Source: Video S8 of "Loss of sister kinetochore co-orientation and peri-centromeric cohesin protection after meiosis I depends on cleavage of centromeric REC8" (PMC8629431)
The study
The authors manipulate living mouse oocytes to ask what controls how sister kinetochores attach to the spindle, and how cohesin near centromeres is protected from the protease Separase, between meiosis I and II.

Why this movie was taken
It compares four conditions, one oocyte per panel, left to right: Mlh1 (+/+)+CDC20, Mlh1 (+/+)+CDC20R132A, Mlh1 (-/-)+CDC20, Mlh1 (-/-)+CDC20R132A. Mlh1 (+/+) oocytes have paired homologues (bivalents); Mlh1 (-/-) oocytes are defective in recombination and contain unpaired univalents. CDC20 mRNA is the injection control; CDC20R132A escapes inhibition by Mad2 and is used to bypass the spindle assembly checkpoint. Magenta: H2B-mCherry, chromosomes. Green: SECURIN-eGFP, whose destruction marks anaphase entry and whose re-accumulation marks entry into meiosis II. Confocal time lapse; the general methods give 15 min intervals and 26 sections 2 µm apart. No clock or scale bar is visible in the supplied frames.

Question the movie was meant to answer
With and without checkpoint bypass, whether and when do oocytes with bivalents or univalents divide, and how do their chromosomes behave?

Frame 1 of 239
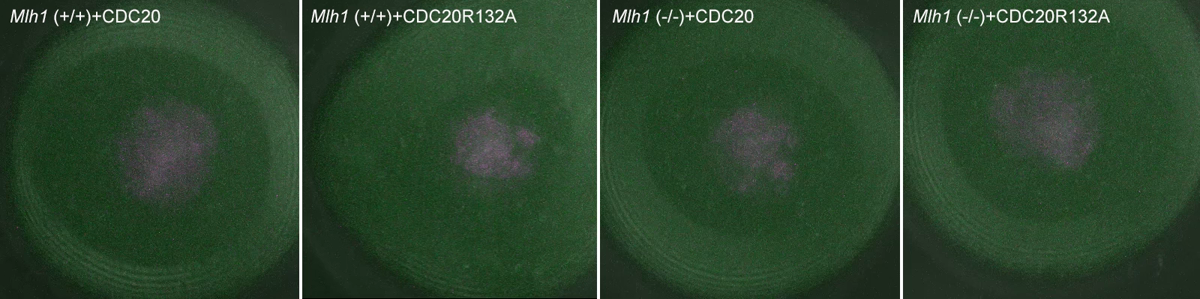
These are four mouse oocytes at the very start of meiosis I, close to nuclear envelope breakdown and long before any division. In the first and fourth oocytes H2B-mCherry fills a broad, rounded, nucleus-sized area, so the envelope is probably still intact or only just breaking down. In the second and third it forms a smaller, lobed cluster, so those cells may be slightly ahead. There is no metaphase plate or polar body, and the faint chromatin signal does not resolve bivalents from univalents. SECURIN-eGFP is diffuse through the cytoplasm of all four cells, as expected for a soluble protein, and sets the starting level against which its later destruction can be judged.

Normally, crossovers hold homologues together as bivalents, so microtubules pulling them toward opposite poles generate tension. Until kinetochores are attached, Mad2 and its checkpoint partners restrain CDC20, the activator of the APC/C. Once the checkpoint is satisfied, APC/C-CDC20 sends Securin and cyclin B1 for destruction; Separase then cleaves arm cohesin and homologues part, while protected centromeric cohesin keeps sisters joined for meiosis II.

Without MLH1, most homologues lack crossovers and become univalents, which cannot readily form the normal tension-bearing attachments; in other Mlh1 mutant oocytes they trigger a checkpoint arrest in meiosis I (PMC3898714). CDC20R132A, which Mad2 cannot inhibit, tests whether that checkpoint is what stops such cells dividing, and how univalents behave when anaphase is forced.

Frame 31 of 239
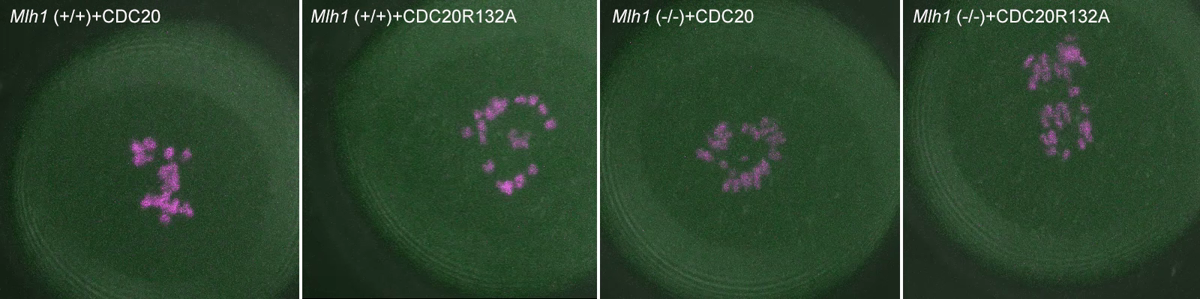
All four oocytes have condensed their chromosomes and begun arranging them on the forming spindle, and none has divided. The first three resolve condensed chromosomes within one acquisition step. The fourth still shows a nucleus-like outline two steps in and condenses one step later, so the cells are not synchronised and it lags by about two steps.

Discrete chromosomes spread into open rings in *Mlh1* (+/+)+CDC20R132A and *Mlh1* (-/-)+CDC20. In other mouse oocyte studies, prometaphase chromosomes are pushed to the surface of the microtubule mass and form such a belt before stable biorientation. The control's looser chain could be a belt seen from another angle. The many slender bodies in the *Mlh1* (-/-) oocytes fit univalents, but cannot be counted reliably.

In *Mlh1* (-/-)+CDC20R132A the chromosomes latterly stretched into two loose groups. SECURIN-eGFP shows no clear loss there or elsewhere, so this is probably scatter along the spindle rather than anaphase. Bypassing the checkpoint has not yet produced visible division.

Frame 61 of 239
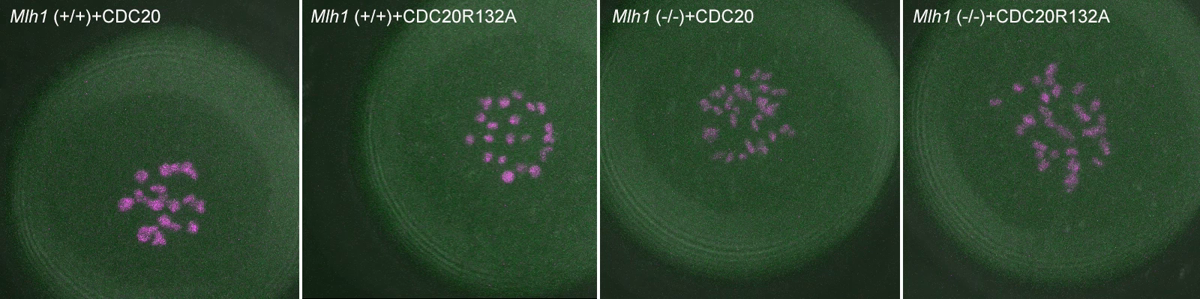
All four oocytes are still in prometaphase, sorting chromosomes on the spindle rather than dividing. The control's clumped chain has loosened into separate, compact bodies, and the central gap in the *Mlh1* (+/+)+CDC20R132A ring has partly filled. That oocyte now shows roughly 20 evenly spaced bodies, fitting the mouse's 20 bivalents; they may be congressing into a plate seen down the spindle axis, although a projection cannot settle this.

In *Mlh1* (-/-)+CDC20, the belt gave way early to a broad scatter of slender bodies. The two groups in *Mlh1* (-/-)+CDC20R132A merged into a similar scatter, which supports the earlier reading that they were not anaphase sets. Univalents probably keep gaining and losing attachments because they lack a homologue to pull against.

SECURIN-eGFP shows no clear fall in any cell. Freeing CDC20 from Mad2 has therefore not yet triggered detectable Securin destruction; APC/C activity probably still has to build up.

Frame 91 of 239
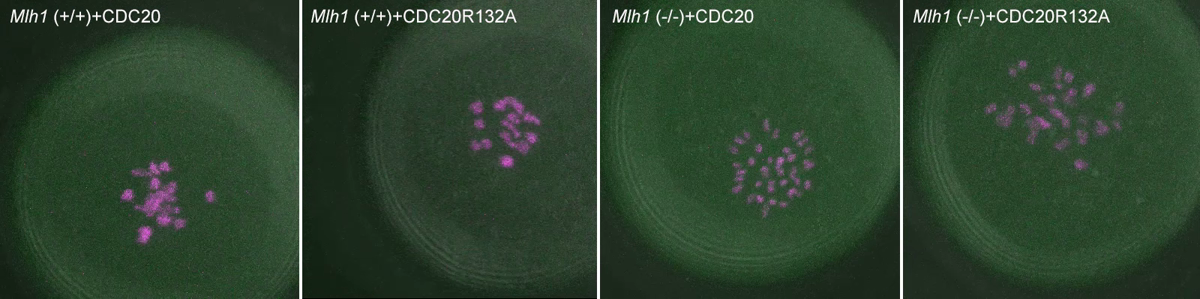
Securin destruction has begun first in the *Mlh1* (+/+)+CDC20R132A oocyte. SECURIN-eGFP holds steady for about half the interval, starts to slip near frame 76, then falls faster at each acquisition step across the whole cytoplasm until roughly half is gone, while the other three cells stay bright. CDC20R132A is probably driving the APC/C without waiting for Mad2 to be silenced. This bears out the idea that APC/C activity needed time to build.

The bivalents in that cell slowly draw closer, then bunch to one side of the group as Securin falls, leaving several apart. They do not form two sets, so Separase has not yet visibly parted the homologues. In other mouse oocytes Securin loss begins about 2 h before Separase becomes active (PMC8280194), so this lag is expected. The slight gathering before the drop need not result from it, although most of the tightening comes with it.

The control gathers its bivalents into a denser cluster with an outlier or two, yet keeps its Securin, consistent with an active checkpoint. The univalents in *Mlh1* (-/-)+CDC20 spread into a rounded array, and those in *Mlh1* (-/-)+CDC20R132A remain scattered. Bypass has not yet detectably lowered Securin in that last oocyte, perhaps partly because it condensed its chromosomes later.

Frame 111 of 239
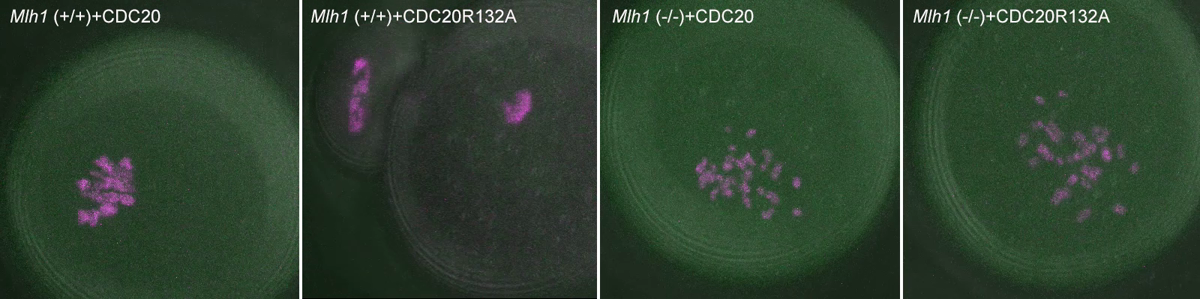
The *Mlh1* (+/+)+CDC20R132A oocyte completes anaphase I and extrudes a polar body, so the Securin loss seen last time did lead to division. Its chromosomes first split, at frame 96, into two ring-like sets of smaller bodies, as expected if freed Separase cut arm cohesin and homologues parted. One set then moves to the cortex, trailed by two or so laggards whose fate is unclear. The cortex bulges around that set and pinches off, and the set left in the egg contracts into a tight mass. The laggards may reflect bivalents not fully bioriented when bypass forced anaphase, although some lagging can occur in normal meiosis I.

The control meanwhile draws its outliers into a compact, plate-like group. Its SECURIN-eGFP slips by about a tenth in the last two acquisition steps, perhaps the first sign that its checkpoint is easing, but it is still aligned and undivided while its bypassed counterpart divides.

Univalents in both *Mlh1* (-/-) oocytes keep rearranging without separating into two sets, and Securin stays high. In the CDC20R132A cell, bypass has still not triggered anaphase; its later start or slower APC/C activation could explain this.

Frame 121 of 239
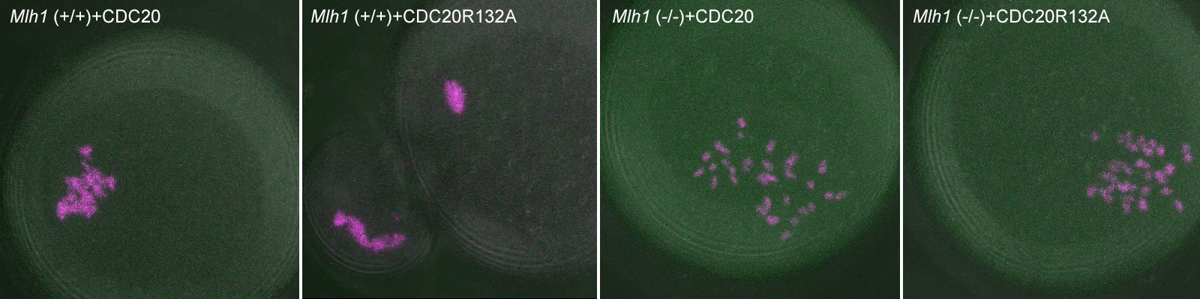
The control oocyte is now clearly destroying Securin: its SECURIN-eGFP falls at both acquisition steps, losing about a third of what remained. Its checkpoint is probably releasing APC/C-CDC20. Its bivalents stay in one clustered group as they shift toward the nearby cortex, probably carried by the migrating spindle. They have not split, so homologues are still joined; in other mouse oocytes Separase becomes active only in the last half hour before polar body extrusion (PMC8280194), long after Securin loss begins.

The *Mlh1* (+/+)+CDC20R132A egg keeps its chromosomes in a compact oval mass, and Securin has not returned to mark meiosis II entry. Its polar body is large, and the chromatin within it bends into an arc.

The *Mlh1* (-/-)+CDC20 univalents scatter further while Securin stays high, fitting a persistent checkpoint. With CDC20R132A, the univalents shift together toward one side of the oocyte and gather somewhat. Securin there dips slightly, by less than a tenth, and no anaphase sets form.

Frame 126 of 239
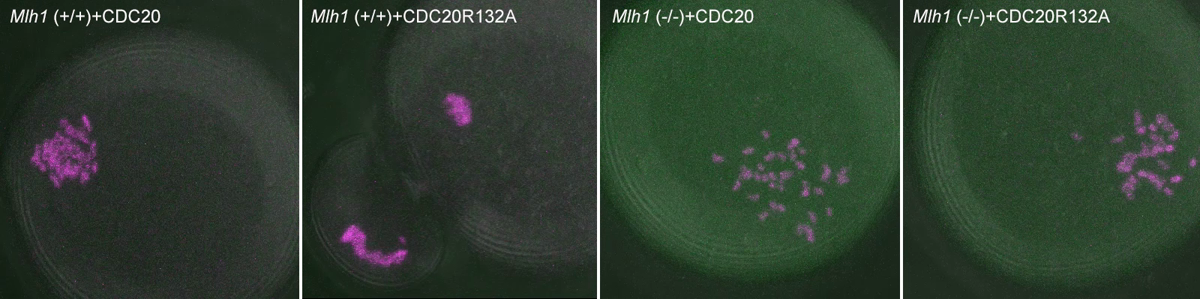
The control oocyte destroys most of its remaining Securin. SECURIN-eGFP drops sharply across its cytoplasm within one acquisition step (about 15 min if the stated interval applies), losing roughly three quarters of what was left. Its compact bivalent group shifts closer to the cortex and loosens into a rounded cluster fringed by slender bodies, and the area it covers grows by about a third. Homologues may be starting to part as Separase is freed, with both sets overlapping in projection, but a turned or shifted spindle could look similar. Two sets are not yet distinguishable.

The univalents in *Mlh1* (-/-)+CDC20 rearrange again with Securin still high, so that cell stays arrested while the control proceeds. With CDC20R132A, the univalents draw closer together toward one side, leaving one well behind. Securin there declines a little further, by about a tenth, which may be the slow start of its own APC/C activity.

The divided egg's chromosome mass only reorients slightly. Securin has not recovered, so entry into meiosis II remains unmarked.

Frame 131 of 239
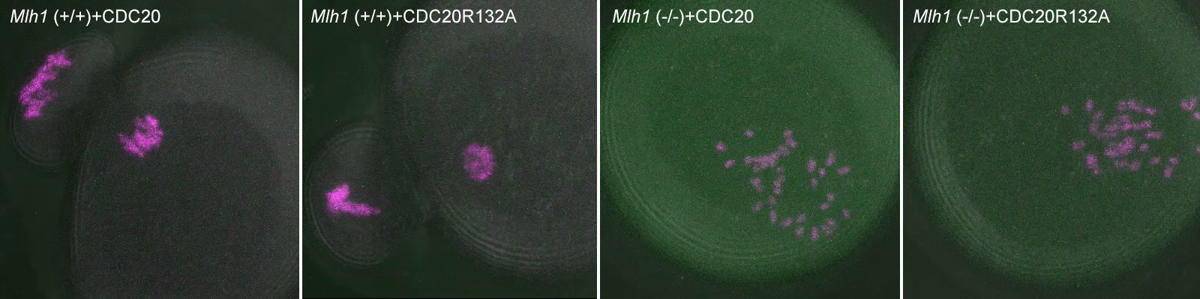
The control oocyte has completed anaphase I and extruded its polar body, apparently within a single acquisition step. Its one rounded cluster is replaced by two well-separated H2B-mCherry sets, an elongated band in the polar body and a compact mass in the egg. Freed Separase has presumably cut arm cohesin so homologues could part, which supports the earlier suspicion of anaphase. No laggards are visible between the sets, unlike in the bypassed bivalent oocyte. The control's polar body is also sizeable, so a large one is not peculiar to bypass.

The already divided egg's chromosomes round into a compact disc, still without resolving separate bodies, and Securin has not returned.

Univalents in *Mlh1* (-/-)+CDC20 open into a looser, partly ring-like array with Securin still high, consistent with checkpoint arrest. With CDC20R132A, they spread back toward the cell centre while Securin keeps falling, now about 30% below its earlier plateau. CDC20R132A is therefore probably activating the APC/C despite univalents that have formed no plate, but no anaphase sets are distinguishable.

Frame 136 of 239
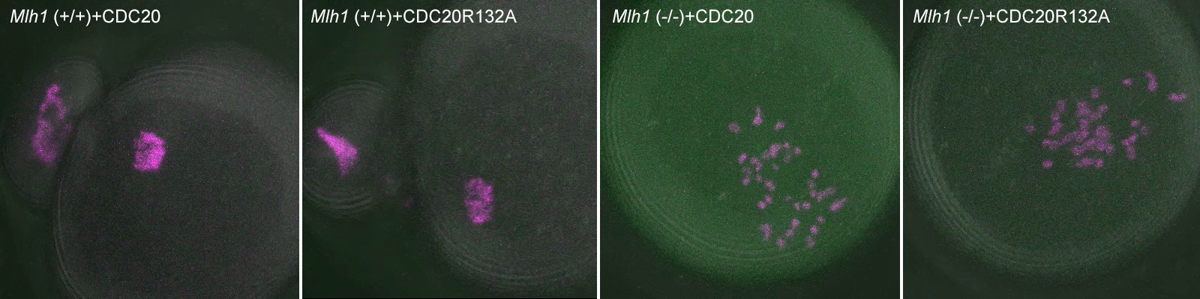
Securin is now clearly being destroyed in the *Mlh1* (-/-)+CDC20R132A oocyte. Its SECURIN-eGFP falls by more than a third in one acquisition step, leaving less than half its plateau, while the *Mlh1* (-/-)+CDC20 cell stays bright. The mutant CDC20 is probably activating the APC/C despite poorly attached univalents. Those univalents shift together, with a few trailing toward the cortex, but they form no anaphase sets, so any Separase freed so far has not produced visible segregation.

The checkpoint probably still holds the *Mlh1* (-/-)+CDC20 cell, whose univalents rearrange without settling into a plate.

The control egg's chromosomes draw into a more compact block while its polar-body chromatin loosens. The divided CDC20R132A egg's disc becomes an elongated oval with a rougher texture, perhaps because the mass turns or starts to loosen. Securin has not visibly recovered in either egg. Very faint H2B-mCherry spots between that egg and its polar body may be remnants of the laggards, but are too weak to identify.

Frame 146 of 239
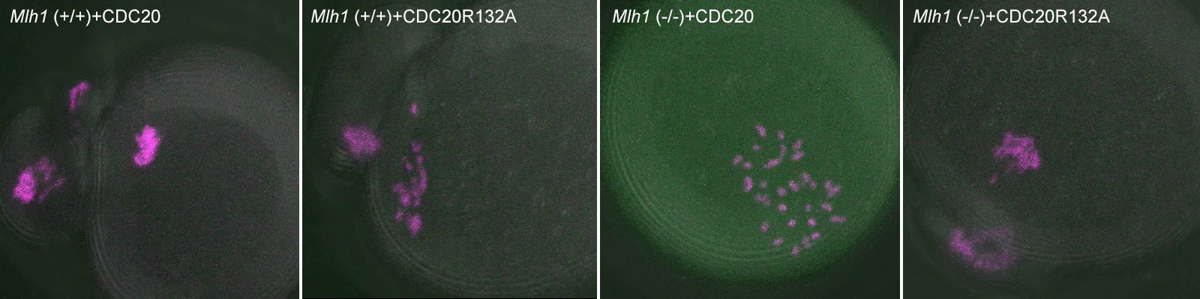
The *Mlh1* (-/-)+CDC20R132A oocyte enters anaphase as its Securin reaches a minimum. The univalents part into two similarly bulky groups with a few stragglers between them. By the next acquisition step, one set forms a ring at the cortex, probably inside a forming polar body, while the other compacts in the egg. The *Mlh1* (-/-)+CDC20 cell keeps its Securin and scattered univalents, which strongly suggests that Mad2-dependent inhibition of CDC20 is what holds it back. H2B-mCherry cannot tell whether whole univalents went to one pole or sisters separated. In other *Mlh1* (-/-) oocytes given CDC20R132A, kinetochores stayed mono-oriented and univalents segregated randomly without forming a plate (PMC3898714), which favours the first.

The divided *Mlh1* (+/+)+CDC20R132A egg appears to enter meiosis II. Its compact mass breaks into many bodies that then straggle along the cortex, perhaps dyads in prometaphase II, and SECURIN-eGFP begins a faint rise across its cytoplasm at the same time. The control egg's chromosomes stay compact, while its polar-body chromatin breaks into separate clumps, and its Securin has not returned.

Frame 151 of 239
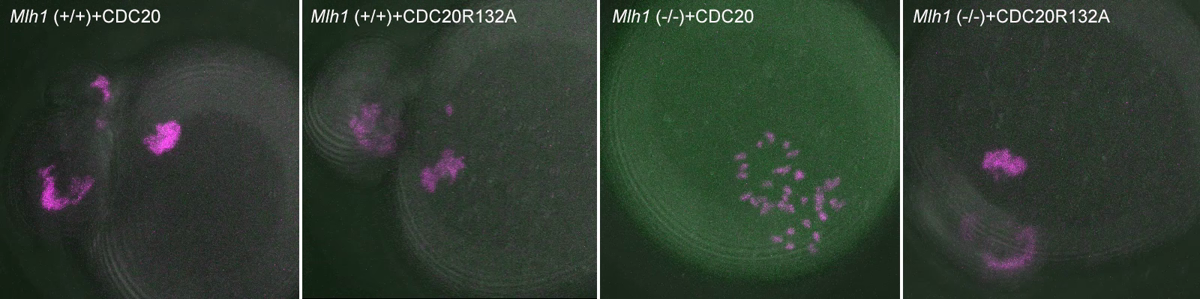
The *Mlh1* (-/-)+CDC20R132A oocyte continues its forced division. Its egg set contracts into a tight, plate-like bar and the trailing straggler is no longer distinct. The outgoing set opens into an arc within a bulge of the cortex, which strengthens the reading that a polar body is forming, although closure of its neck cannot be confirmed. Such compaction probably follows spindle disassembly, so it need not mean a meiosis II plate.

In the divided *Mlh1* (+/+)+CDC20R132A egg, the chromosomes strung along the cortex regather into one irregular cluster, leaving a single body apart. Microtubules of a re-forming spindle are probably collecting them, and the outlier may be an anaphase laggard or an unattached dyad. SECURIN-eGFP rises slightly again there, but has regained only about 15% of what was lost in meiosis I. Polar-body chromatin spreads in both *Mlh1* (+/+) cells, while the control egg's chromosomes stay compact and its Securin stays low.

The *Mlh1* (-/-)+CDC20 univalents shuffle again under high Securin, so arrest persists.

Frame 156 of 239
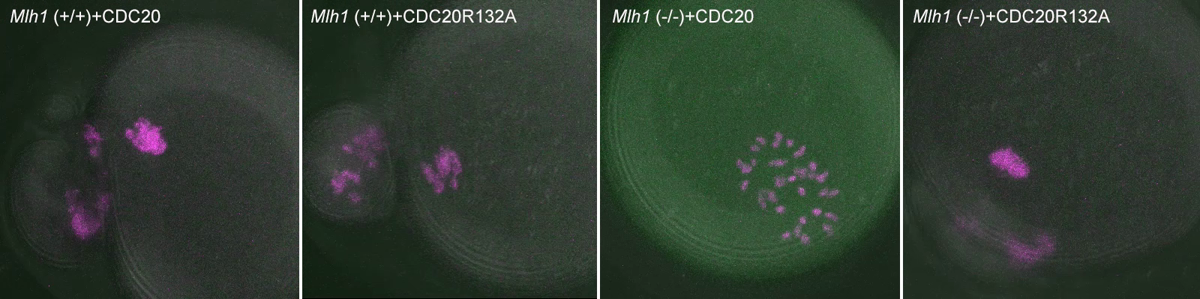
The divided *Mlh1* (+/+)+CDC20R132A egg is still organising its chromosomes. Its irregular cluster reshapes into a rounder, open group in which separate bodies show, and the lone outlier is no longer visible. Spindle microtubules may have captured and drawn it in, which would favour an unattached chromosome over abandoned debris, but nothing shows it travelling. The open arrangement fits prometaphase II better than a settled plate. Its small Securin recovery stops rising here, so the APC/C may not be fully shut off.

The control egg's compact set turns and loosens at its edge, with small bodies projecting, perhaps as its own new spindle takes hold. Its SECURIN-eGFP starts a first faint rise, as expected if it is entering meiosis II. Polar-body chromatin breaks into patches in the bypassed cell and fades and shifts in the control.

In *Mlh1* (-/-)+CDC20R132A, the egg set contracts from a ragged bar into a smaller, smoother oval, so post-anaphase compaction is continuing. The outgoing arc collapses along the cortex, though closure of the polar body remains unconfirmed.

The *Mlh1* (-/-)+CDC20 univalents shuffle again under high Securin. They are not static, so their arrest probably reflects continuing failure to form stable attachments.

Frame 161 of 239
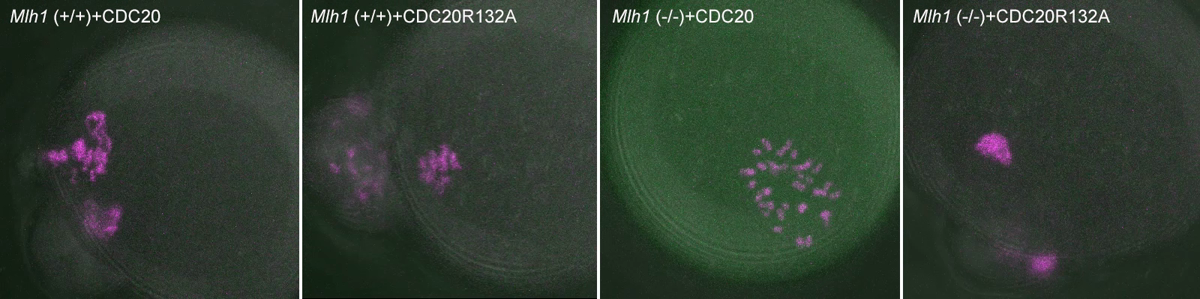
The control egg now appears to enter meiosis II: it loosens its compact chromosome set as SECURIN-eGFP rises clearly across its cytoplasm. In one acquisition step, the smooth mass is replaced by a string of clumps with a loop at one end and one body at the cortex, probably as a new spindle starts to pull on the chromosomes in prometaphase II. The egg also turned or shifted against its polar body, so some clumps could be polar-body chromatin lying over the egg. The fainter, ring-like group nearby probably is. Returning Securin suggests that the APC/C has been turned down again.

The *Mlh1* (+/+)+CDC20R132A egg keeps its chromosomes in one group, with individual bodies still distinct, while its polar-body chromatin scatters and fades. Its slight Securin recovery is already slipping back, unlike the control's.

In *Mlh1* (-/-)+CDC20R132A, the outgoing set contracts from a diffuse arc towards one small, brighter clump at the cortex, and the egg set stays compact as it turns. That egg therefore shows no sign yet of resolving separate chromosomes, and its Securin remains low, in keeping with its later division.

The *Mlh1* (-/-)+CDC20 univalents shuffle again under high Securin, so the arrest holds.

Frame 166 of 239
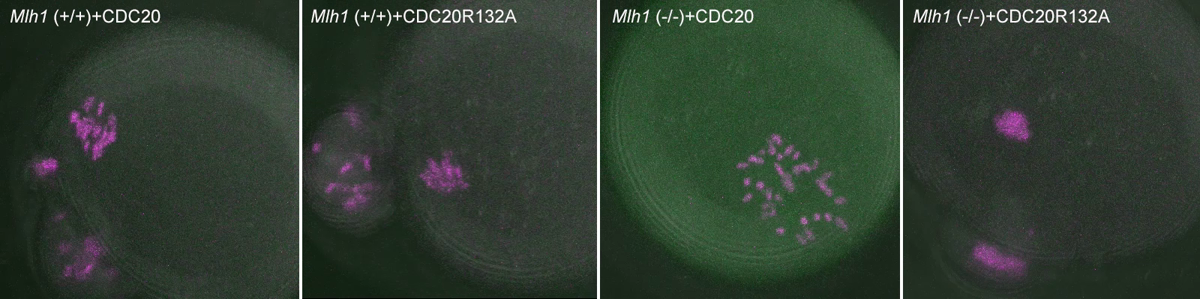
The control egg now resolves its chromosomes into a rounded group of slender, separate bodies, as expected of dyads being sorted on a new spindle in prometaphase II. The change takes one acquisition step, and the group draws clear of the cortex, leaving one clump there. That clump could be polar-body chromatin or a chromosome left behind; the fainter patches now lie within the polar body. SECURIN-eGFP keeps rising, so chromosome behaviour and Securin together mark meiosis II.

The *Mlh1* (+/+)+CDC20R132A egg gathers its chromosomes slightly tighter with a ragged edge, not yet a clear plate, while its polar-body chromatin separates into distinct rods. Its Securin slips further toward the post-anaphase low.

In *Mlh1* (-/-)+CDC20R132A, the egg set stays compact with Securin still low. Its outgoing set lengthens into a bar, still beyond the egg's cortex, so the contraction last time was probably partly a change of viewing angle. A faint H2B-mCherry spot just inside the cortex may be a straggler, but is too weak to identify.

The *Mlh1* (-/-)+CDC20 univalents rearrange again under high Securin, so arrest persists.

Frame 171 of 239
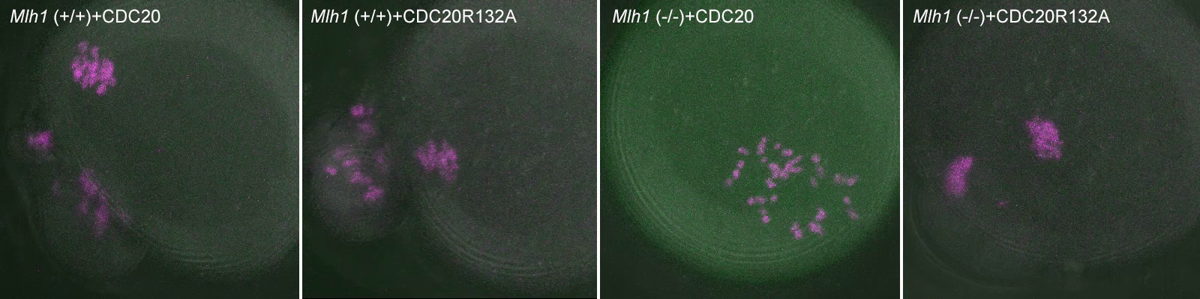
The *Mlh1* (-/-)+CDC20R132A egg now appears to be loosening its compact chromosome set. The smooth oval is replaced in one acquisition step by a larger, ragged-edged mass, perhaps the first stage of individualising chromosomes on a new spindle, as the control egg did earlier. SECURIN-eGFP there shows its first slight rise. The outgoing set now lies just inside the cell outline, while the bulge beyond the cortex holds no visible chromosomes. The oocyte may have rotated, but the set may also be slipping back through a neck that never closed. A faint H2B-mCherry spot still lies apart from both sets, which makes a straggler or chromatin fragment more likely than noise.

The control egg keeps its chromosomes as separable bodies in a slightly tighter, rounder group, with no clear plate. That group moves farther from the cortical clump, which stays beside the polar body; this favours polar-body chromatin but does not prove it. Its SECURIN-eGFP keeps rising and has regained over a third of what meiosis I destroyed.

The *Mlh1* (+/+)+CDC20R132A egg's group only reshapes, while its polar-body chromatin rearranges. The *Mlh1* (-/-)+CDC20 univalents shuffle again under high Securin, still arrested.

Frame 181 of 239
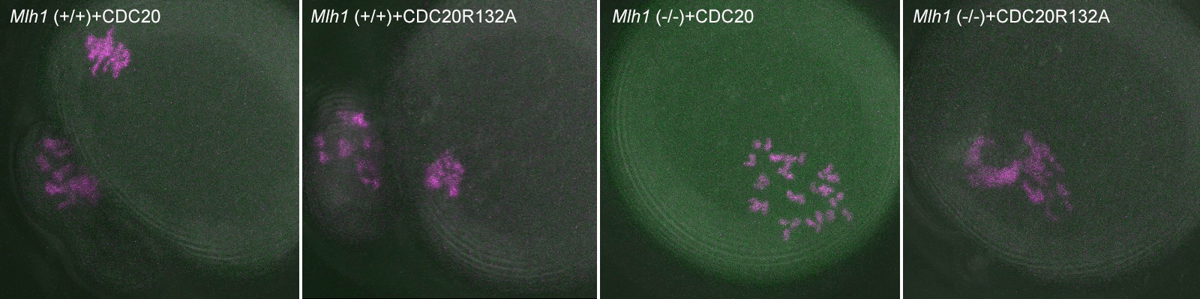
The *Mlh1* (-/-)+CDC20R132A egg now enters meiosis II: it clearly individualises its chromosomes while SECURIN-eGFP rises. In one acquisition step its ragged mass opens into slender strands and bodies, and these spread further in the next, probably as microtubules of a new spindle pull on them in prometaphase II. The outgoing set bends into an arc inside the egg's outline until the two sets nearly overlap, and the bulge beyond the cortex shrinks away. The polar body therefore probably retracted rather than closing, although rotation could bring one over the egg in projection. In other *Mlh1* (-/-) oocytes given CDC20R132A, cytokinesis failed in about a quarter (PMC3898714). The faint spot is no longer distinct.

The control egg's chromosomes remain a tight group with slender projections, and its Securin climbs further. The cortical clump joins the polar-body patches, making polar-body chromatin its likelier identity. The *Mlh1* (+/+)+CDC20R132A egg draws its chromosomes into a rounder, more compact group, but no plate is evident, and its brief Securin recovery has faded almost completely.

The *Mlh1* (-/-)+CDC20 univalents shuffle twice more under high Securin, still arrested.

